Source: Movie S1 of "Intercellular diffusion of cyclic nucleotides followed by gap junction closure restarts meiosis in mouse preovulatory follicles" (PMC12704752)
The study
The authors image cyclic nucleotides in live, isolated mouse preovulatory follicles to learn how luteinizing hormone (LH), whose receptors are in the outer granulosa cells, signals to the oocyte about 10 cell layers away.

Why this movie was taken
It maps cAMP over space and time in one whole follicle given 10 nM LH. The mouse expresses the FRET sensor cAMPFIRE-M globally; extra sensor mRNA was injected into the oocyte. Single panel: one confocal optical section at the oocyte equator, shown as CFP/YFP emission ratio (higher ratio = more cAMP; colour bar 1 to 7, dark blue through green and yellow to white). The area outside the follicle is masked black. The oocyte is central, surrounded by cumulus cells, then mural granulosa cells, with some theca cells at the edge. Images every 1 min for 10 min before LH and 60 min after, then every 5 min to 180 min, so playback time is not uniform. A title card overlies the opening; a clock and an "LH added" label are printed. Scale bar 100 µm.

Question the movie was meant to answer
Does cAMP change in the different regions of the follicle after LH, and if so, where, when and in what direction?

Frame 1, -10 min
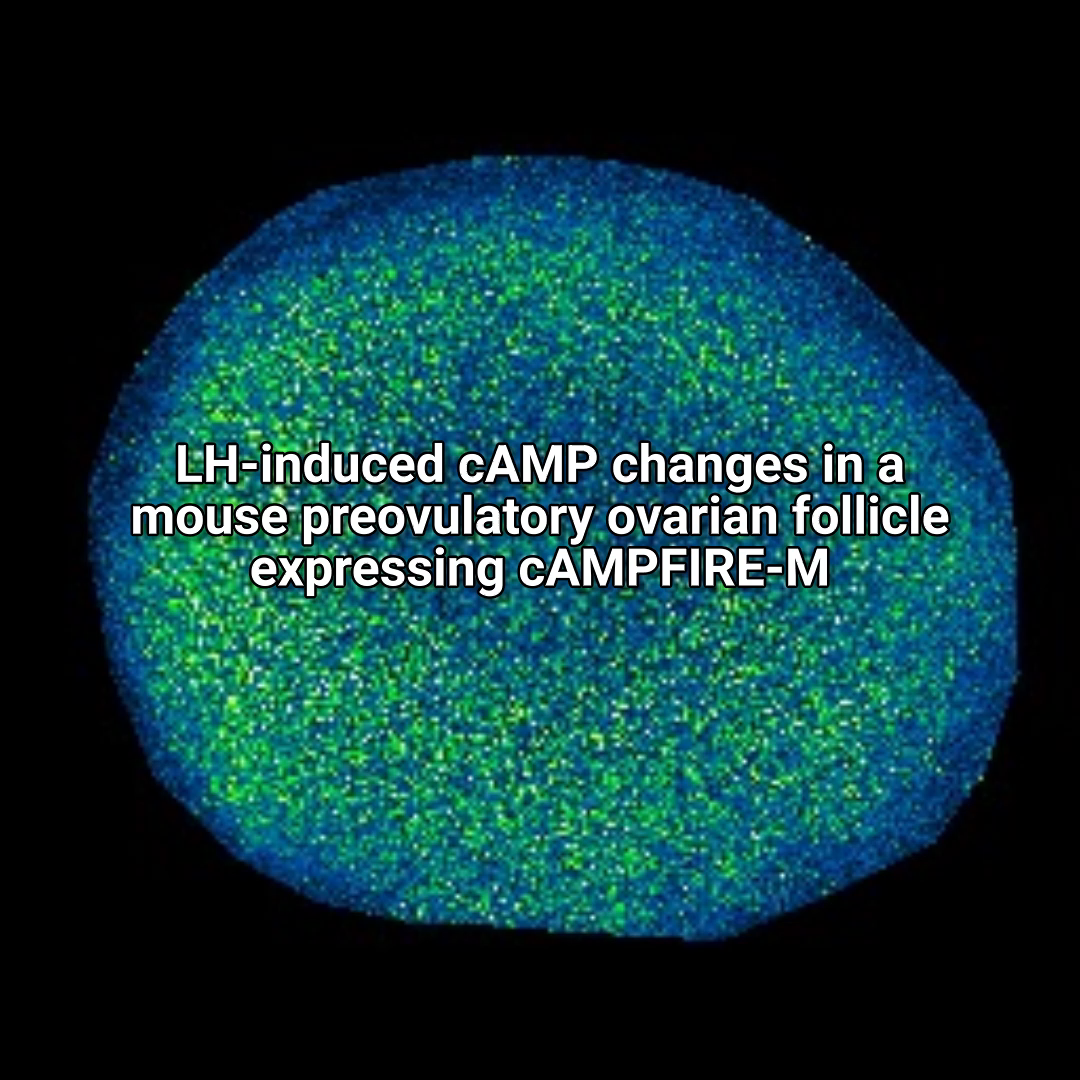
This follicle is a layered, gap-junction-coupled signalling unit: a central oocyte, the cumulus cells around it, mural granulosa cells outside those, and some theca at the edge. From other work, the oocyte makes its own cAMP through the constitutively active receptor GPR3 and Gs, which keeps it arrested in meiotic prophase. Granulosa cells make cGMP through NPR2, and this diffuses inward through gap junctions and inhibits the oocyte phosphodiesterase PDE3A, protecting that cAMP. LH receptors in the outer granulosa couple to Gs and should raise cAMP there, while LH also lowers cGMP, which should release PDE3A. The experiment asks how far any cAMP rise travels inward, and whether cAMP in the oocyte rises or falls.

LH has not yet been added, so this is the basal state. The sensor reports low to moderate cAMP throughout: the ratio is lowest in the peripheral rim of theca and probably outermost mural cells, and higher in the granulosa beneath. A broad central zone also reads somewhat lower, but the title hides much of it, so the oocyte cannot be cleanly separated from the cumulus. The speckle is probably pixel noise from dim sensor, so neither it nor the mild regional differences should be read as cell-by-cell cAMP differences.

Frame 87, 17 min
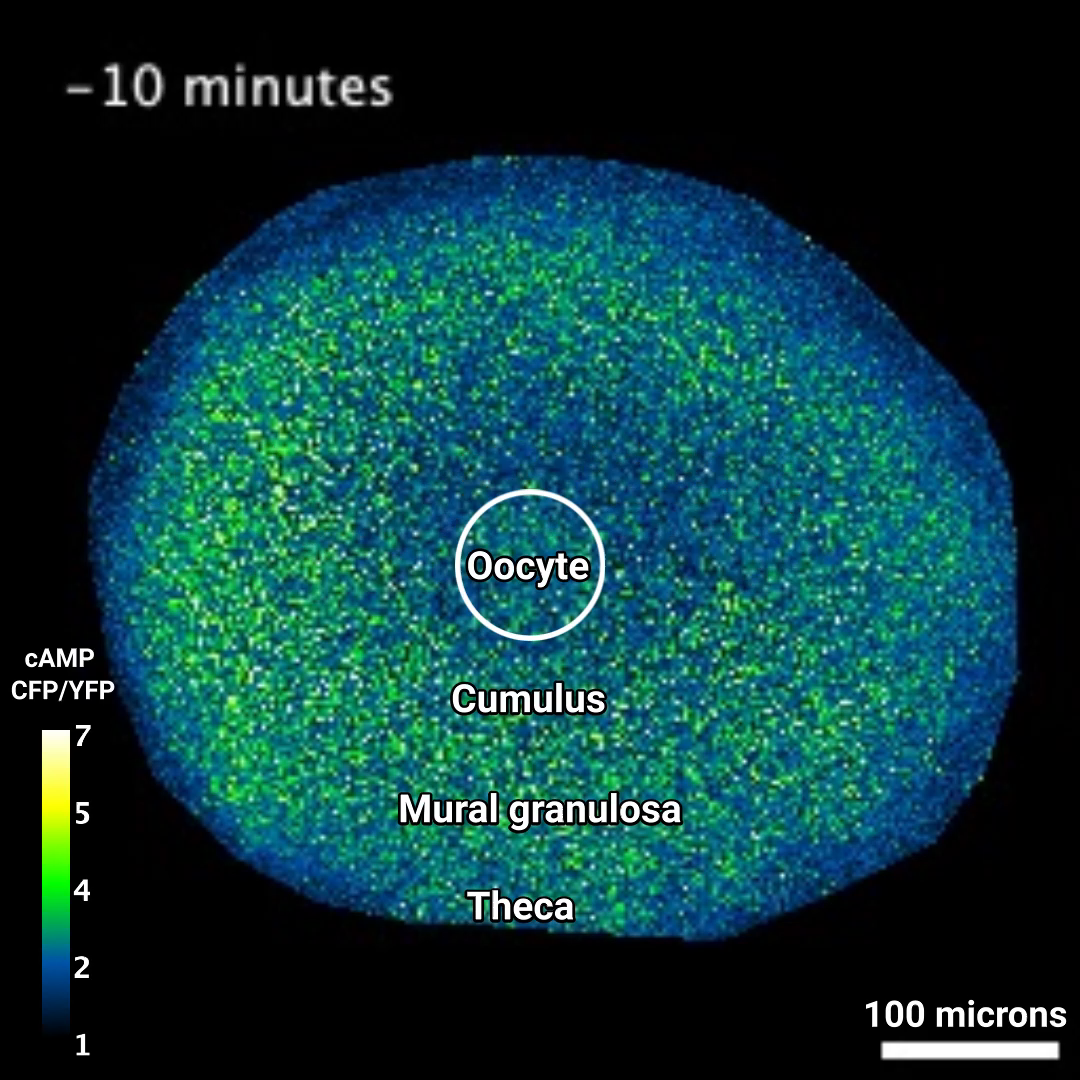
The follicle is still in its basal, pre-LH state. The printed clock reads −10 minutes and the sensor pattern matches the earlier view, so this is the same time point held on screen and says nothing about a response to LH.

The anatomical labels now allow a better reading of the baseline. The outlined oocyte reports a modest ratio, about 2.5, slightly above the cumulus around it at about 2.2. A small cAMP excess is what an oocyte making its own cAMP should show, but the ratio alone cannot show whether that cAMP comes from GPR3 or is enough to hold meiotic arrest, and the extra sensor in the oocyte could shift its ratio a little. The earlier note's lower central zone is therefore not the oocyte: it extends well beyond the outline and lopsidedly to one side of it, into probable cumulus and perhaps antral space. Mural granulosa cells read higher, about 2.8 on average, and the theca-rich rim lowest, near 2. Each region's later change should therefore be judged against its own baseline.

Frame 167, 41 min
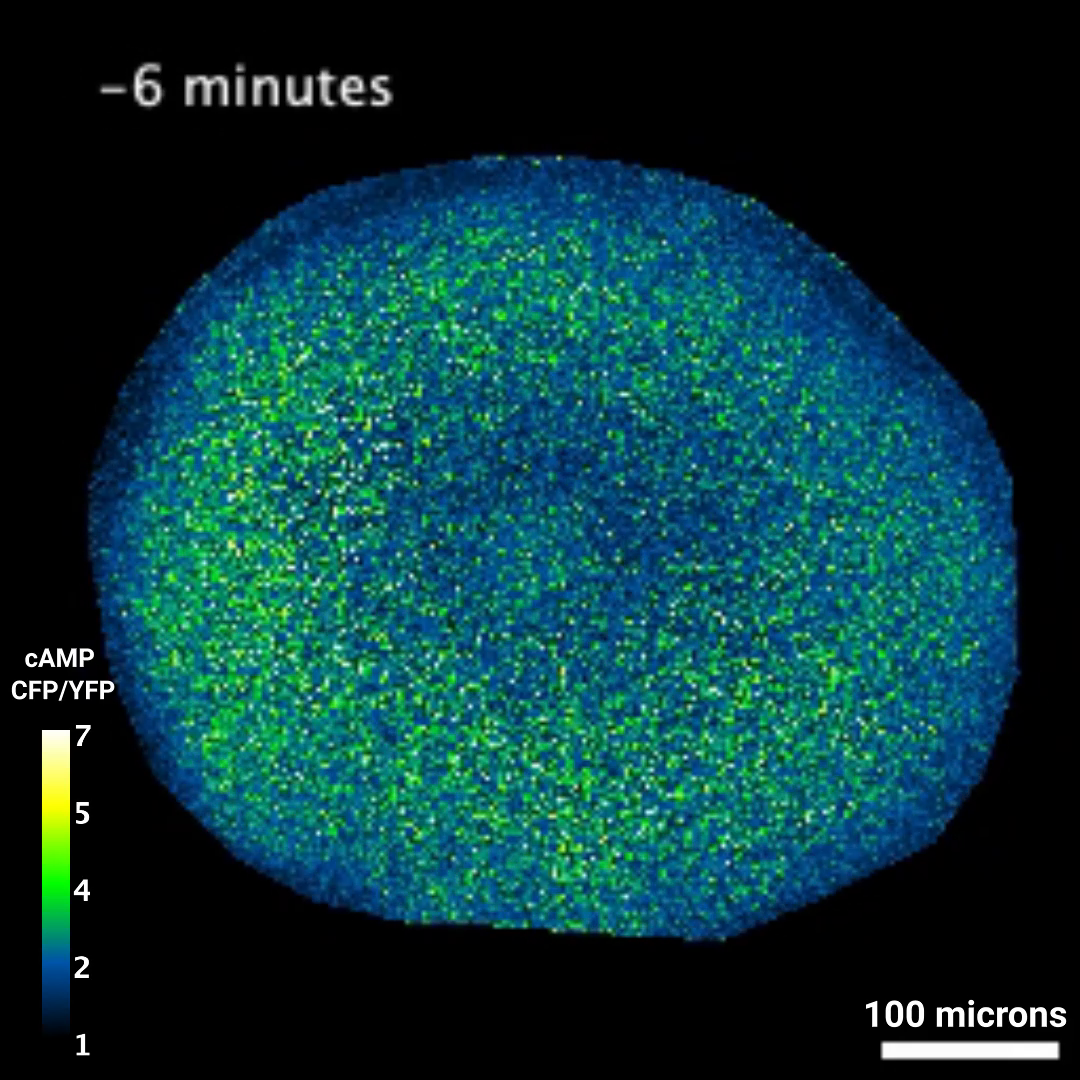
The follicle holds its cAMP steady before LH: the printed clock has advanced only four minutes, to −6, and no region shows a sustained rise or fall. From other work, cells make and break down cAMP within seconds to minutes, so this steadiness probably means that adenylyl cyclase and phosphodiesterase activity are balanced in each layer, rather than that cAMP is inert.

The mural granulosa still reads highest, about 2.8 on average, while the theca-rich rim, near 2, and the broad central zone stay lower. With the outline gone, the oocyte is a faint island at about 2.5 within cumulus at about 2.2, and it keeps that small excess from minute to minute, with no sign that its cAMP is falling. The excess fits cAMP made in the oocyte itself and only partly shared with the cumulus. The inner granulosa on one side looks grainier, but very high and very low pixels sit side by side there, which fits ratio noise from dim sensor better than a local cAMP rise. Any response to LH will have to exceed this flicker and persist over successive frames.

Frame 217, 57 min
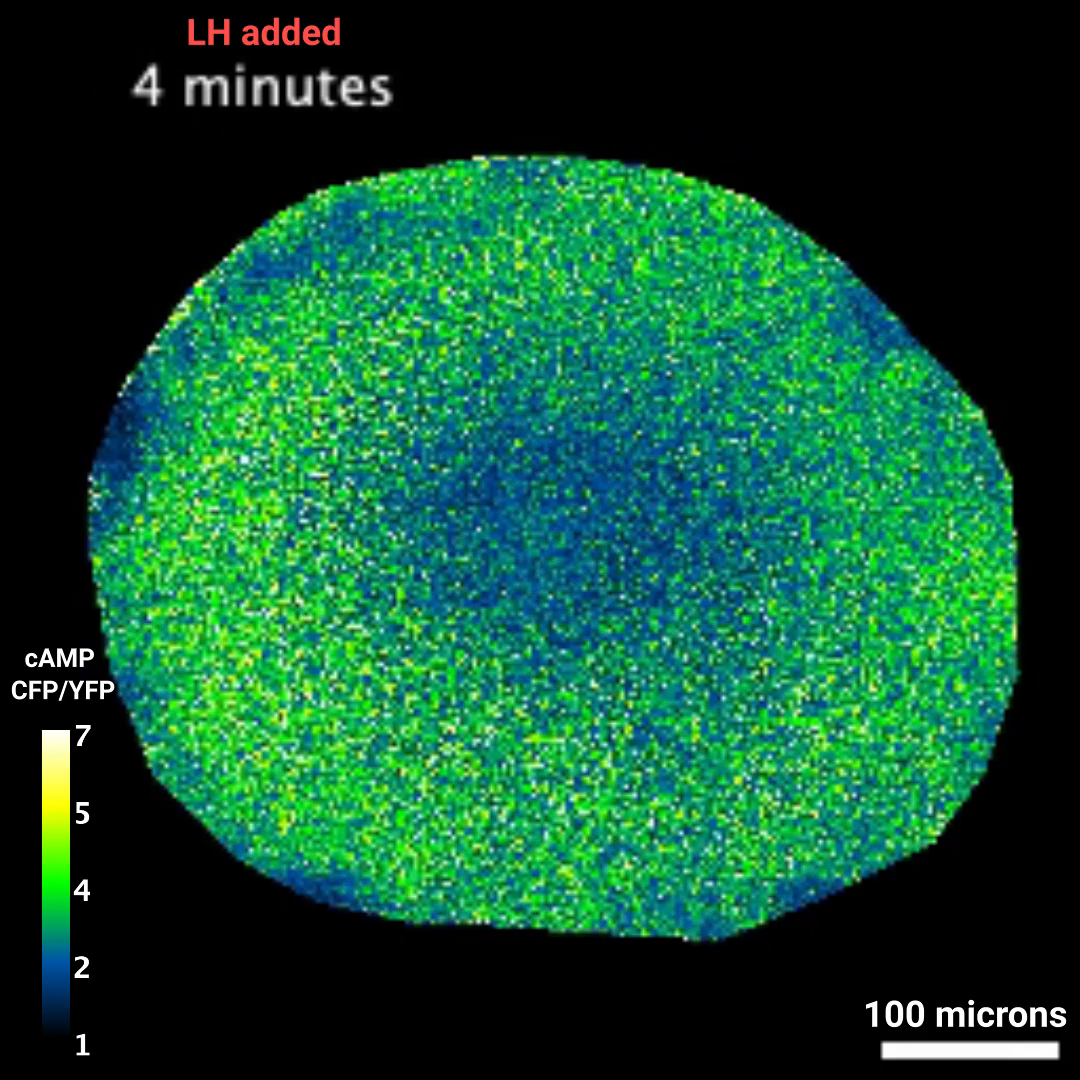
LH has switched on cAMP production in the granulosa, and the rise starts at the outside. cAMP stayed at baseline up to LH addition and showed no clear change at 1 minute. By 2 minutes the outermost cells had jumped from about 2.0 to 2.6 while deeper layers had barely moved, and by 4 minutes most of the mural granulosa reads about 3.1 to 3.4. This persistent, broad rise exceeds the earlier flicker and fits LH receptors activating Gs and adenylyl cyclase faster than phosphodiesterases degrade the product.

The rise also reaches inner mural layers by 3 minutes and the cumulus by 4, where the ratio has edged up from about 2.2 to 2.5. In mouse follicles LH receptors are confined to mural cells near the basal lamina, and even there many cells lack them (PMC7310599), so cAMP probably diffuses inward through gap junctions. The oocyte stays near 2.5, with no clear rise or fall.

Calling the whole rim theca-rich now looks too broad: much of it responds like receptor-bearing outer granulosa. A few patches climb less, from about 1.7 to 2.2–2.7, and may be theca or receptor-poor cells.

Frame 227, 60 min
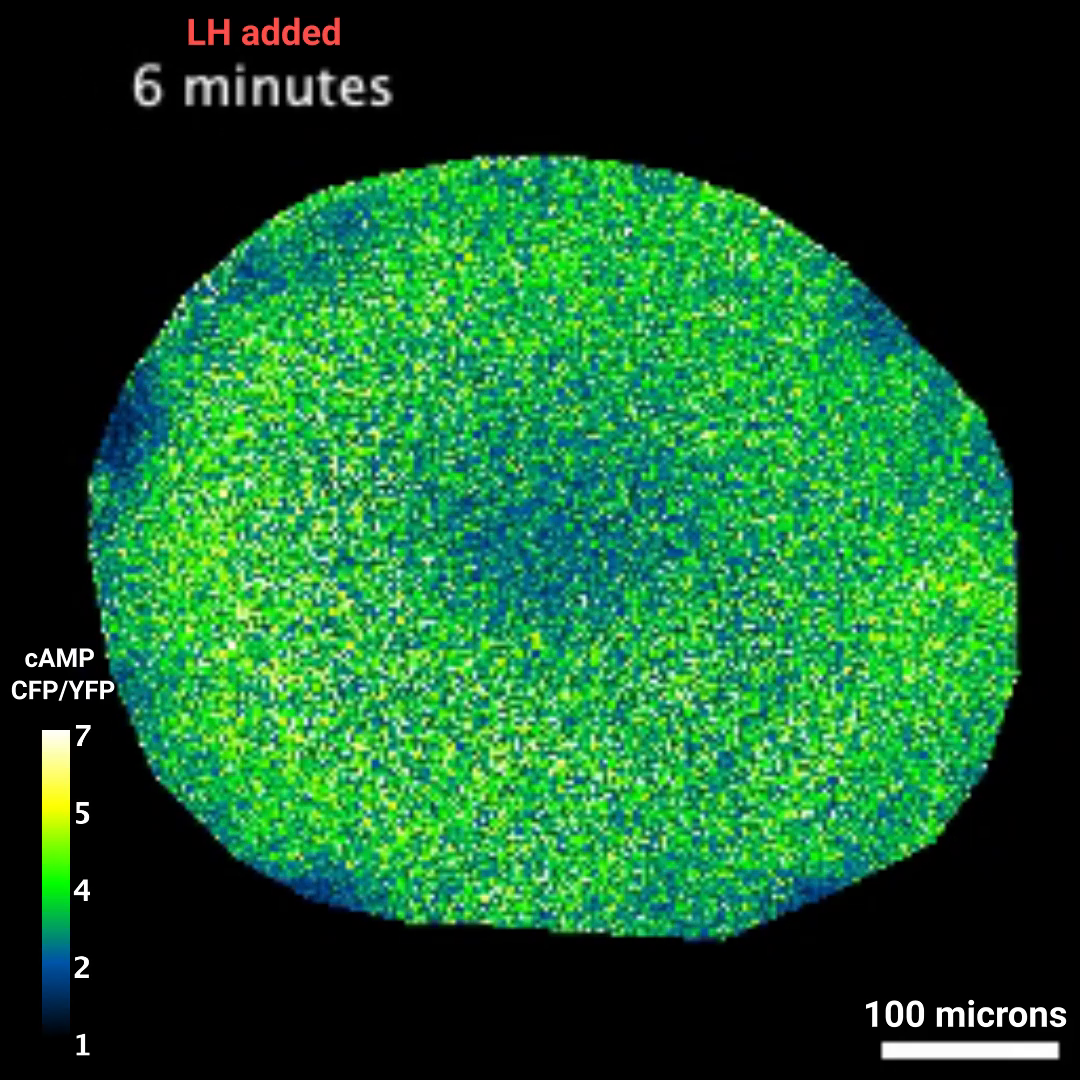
The cAMP rise is moving inward from the mural granulosa toward the oocyte. Between 4 and 6 minutes after LH, the low-cAMP centre shrinks from about 210 to 160 µm across, as inner mural cells climb to about 3.6 and cumulus cells from about 2.5 to 3.1. The change is progressive at 5 and 6 minutes, so it is more than flicker. Most of the outer mural granulosa was already high and gains less.

This outside-to-inside order fits cAMP made in receptor-bearing cells and passed through gap junctions, with phosphodiesterases trimming it on the way. Slow penetration of LH to sparse inner receptors could look similar. The oocyte has begun to rise too, from about 2.5 to 2.8. The cumulus has already overtaken it, reversing the small pre-LH difference, so cAMP would now flow from cumulus to oocyte rather than the other way. There is no sign of a fall.

Small peripheral patches have risen from about 1.7 to 2.3–2.9 and stay well below the neighbouring granulosa. This supports their being theca, which the basal lamina separates from the granulosa network. The small rise could be a weak response of their own, since theca cells carry LH receptors (PMC13271095), or light from granulosa beside them.

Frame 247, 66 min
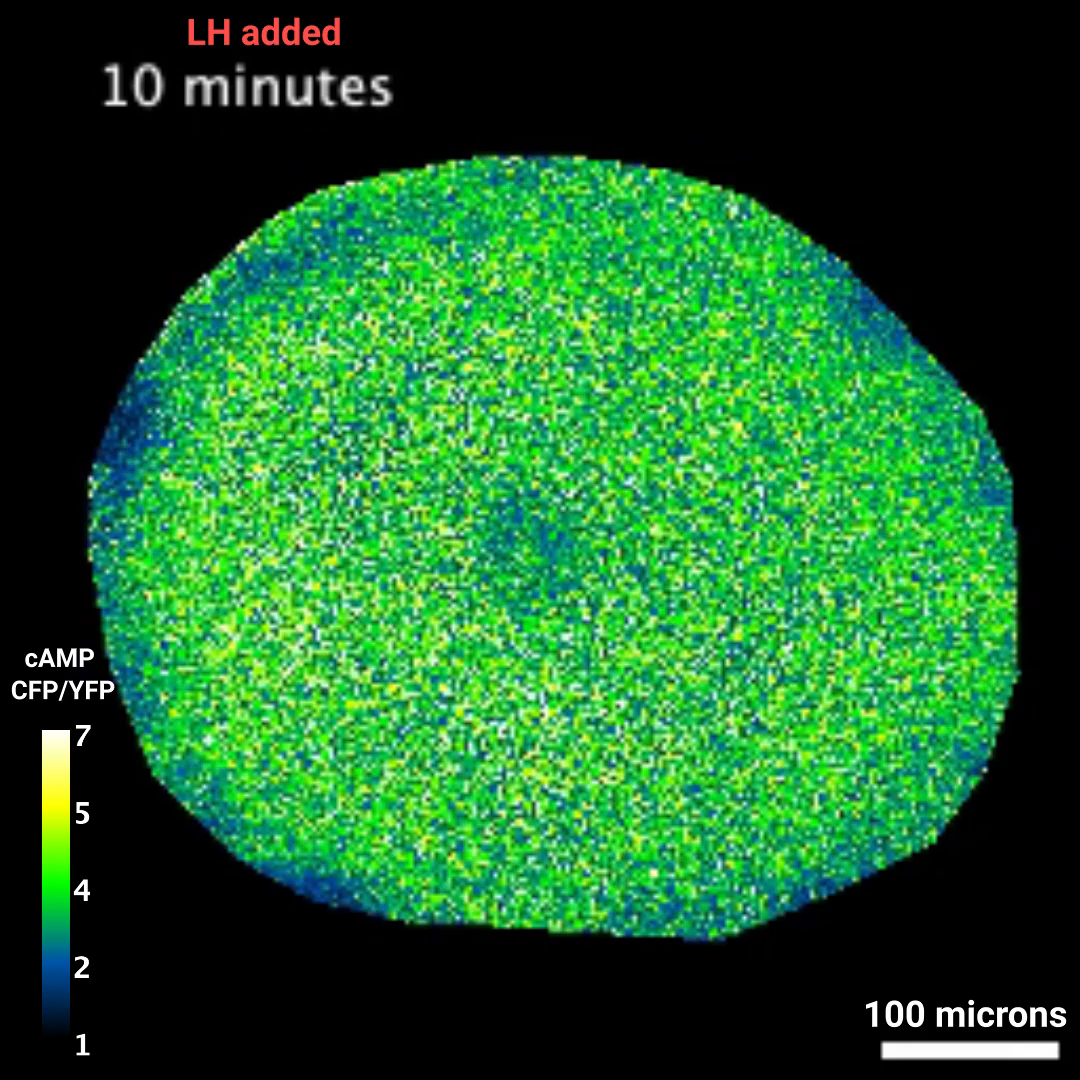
The cAMP rise has now crossed the cumulus and is entering the oocyte. Between 6 and 10 minutes after LH, the cumulus climbs from about 3.1 to 3.8. The low core shrinks steadily, from about 160 µm at 6 minutes to 120 at 7, 100 at 8 and roughly 75 at 9 to 10, close to a mouse oocyte's diameter. By then it is essentially the oocyte alone, and it is less speckled, as expected of a cell carrying extra injected sensor. The oocyte itself rises throughout, from about 2.8 to 3.2.

The oocyte lags the inner cumulus by only one to two minutes but stays lower. cAMP therefore probably passes quickly through the granulosa and into the oocyte, through gap junctions on cumulus projections crossing the zona, while PDE3A or a limited entry rate holds the oocyte below its neighbours. Light from surrounding cumulus could contribute to the apparent rise, although the ratio is uniform from the oocyte's centre almost to its edge. Meiosis is thought to need oocyte cAMP to fall eventually, but no fall is visible yet. The theca-like patches remain lower than the granulosa.

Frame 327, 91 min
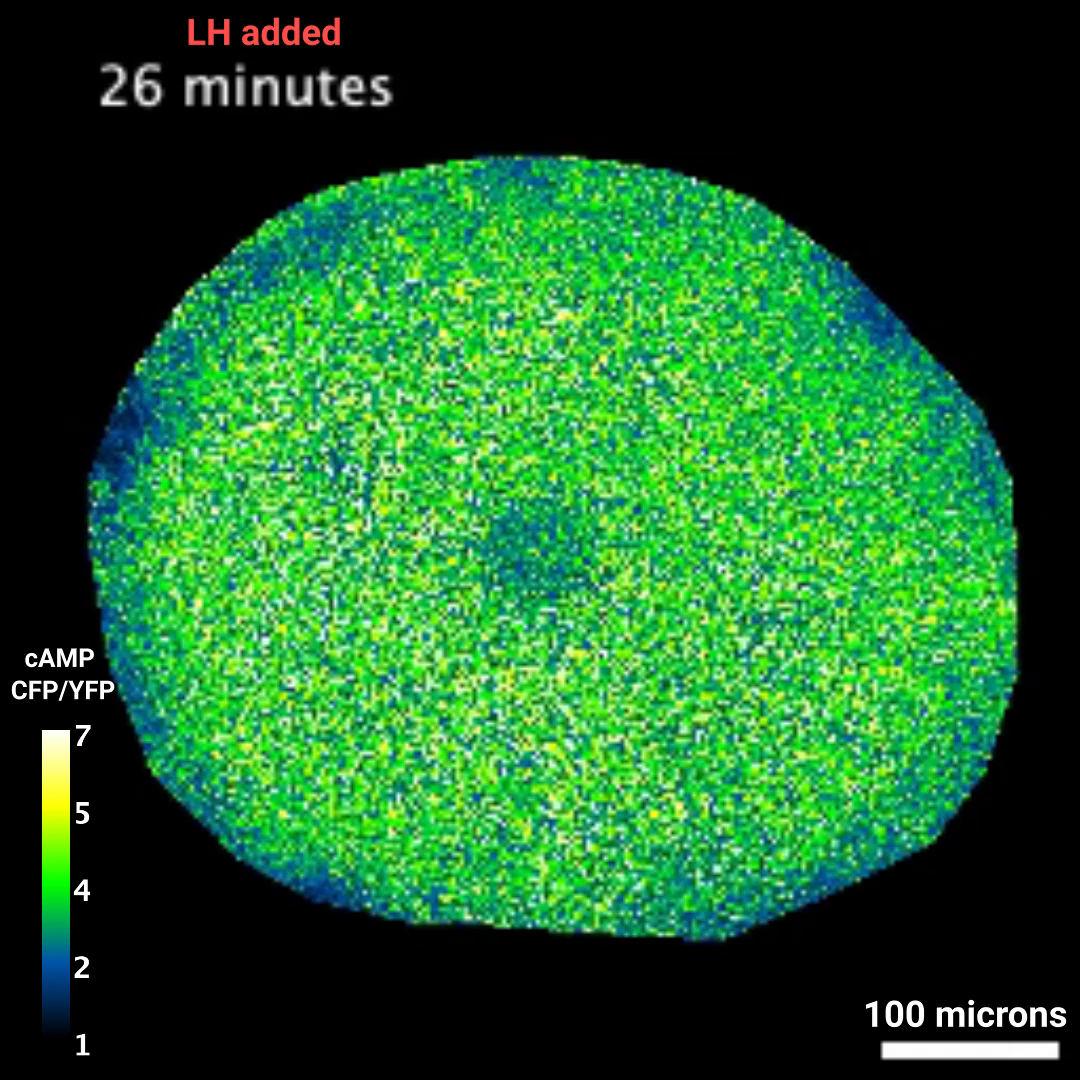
The oocyte's cAMP rise proves transient: it peaks and then turns down while the granulosa stays high. Between about 12 and 20 minutes after LH, the oocyte holds a plateau near 3.4 and its border with the cumulus, at about 3.95, becomes faint. From about 21 minutes it declines, reaching about 3.1 by 26 minutes and standing out again, while the cumulus holds near 4 and most mural cells at 3.4 to 4.

The oocyte must now be removing cAMP faster than it gains it from its own synthesis and from the cumulus. In other mouse follicle work, cGMP falls with a half-time of about 2 minutes in outer granulosa and about 10 minutes in the oocyte (PMC3765613), so by now PDE3A has probably been largely released from inhibition. Reduced entry through gap junctions could add to the fall, and the frames cannot separate these causes. Because the cumulus stays high, stray cumulus light cannot explain the decline.

The oocyte is still clearly above its pre-LH level of about 2.5, so only part of the rise has been undone and this frame does not show that meiosis has resumed.

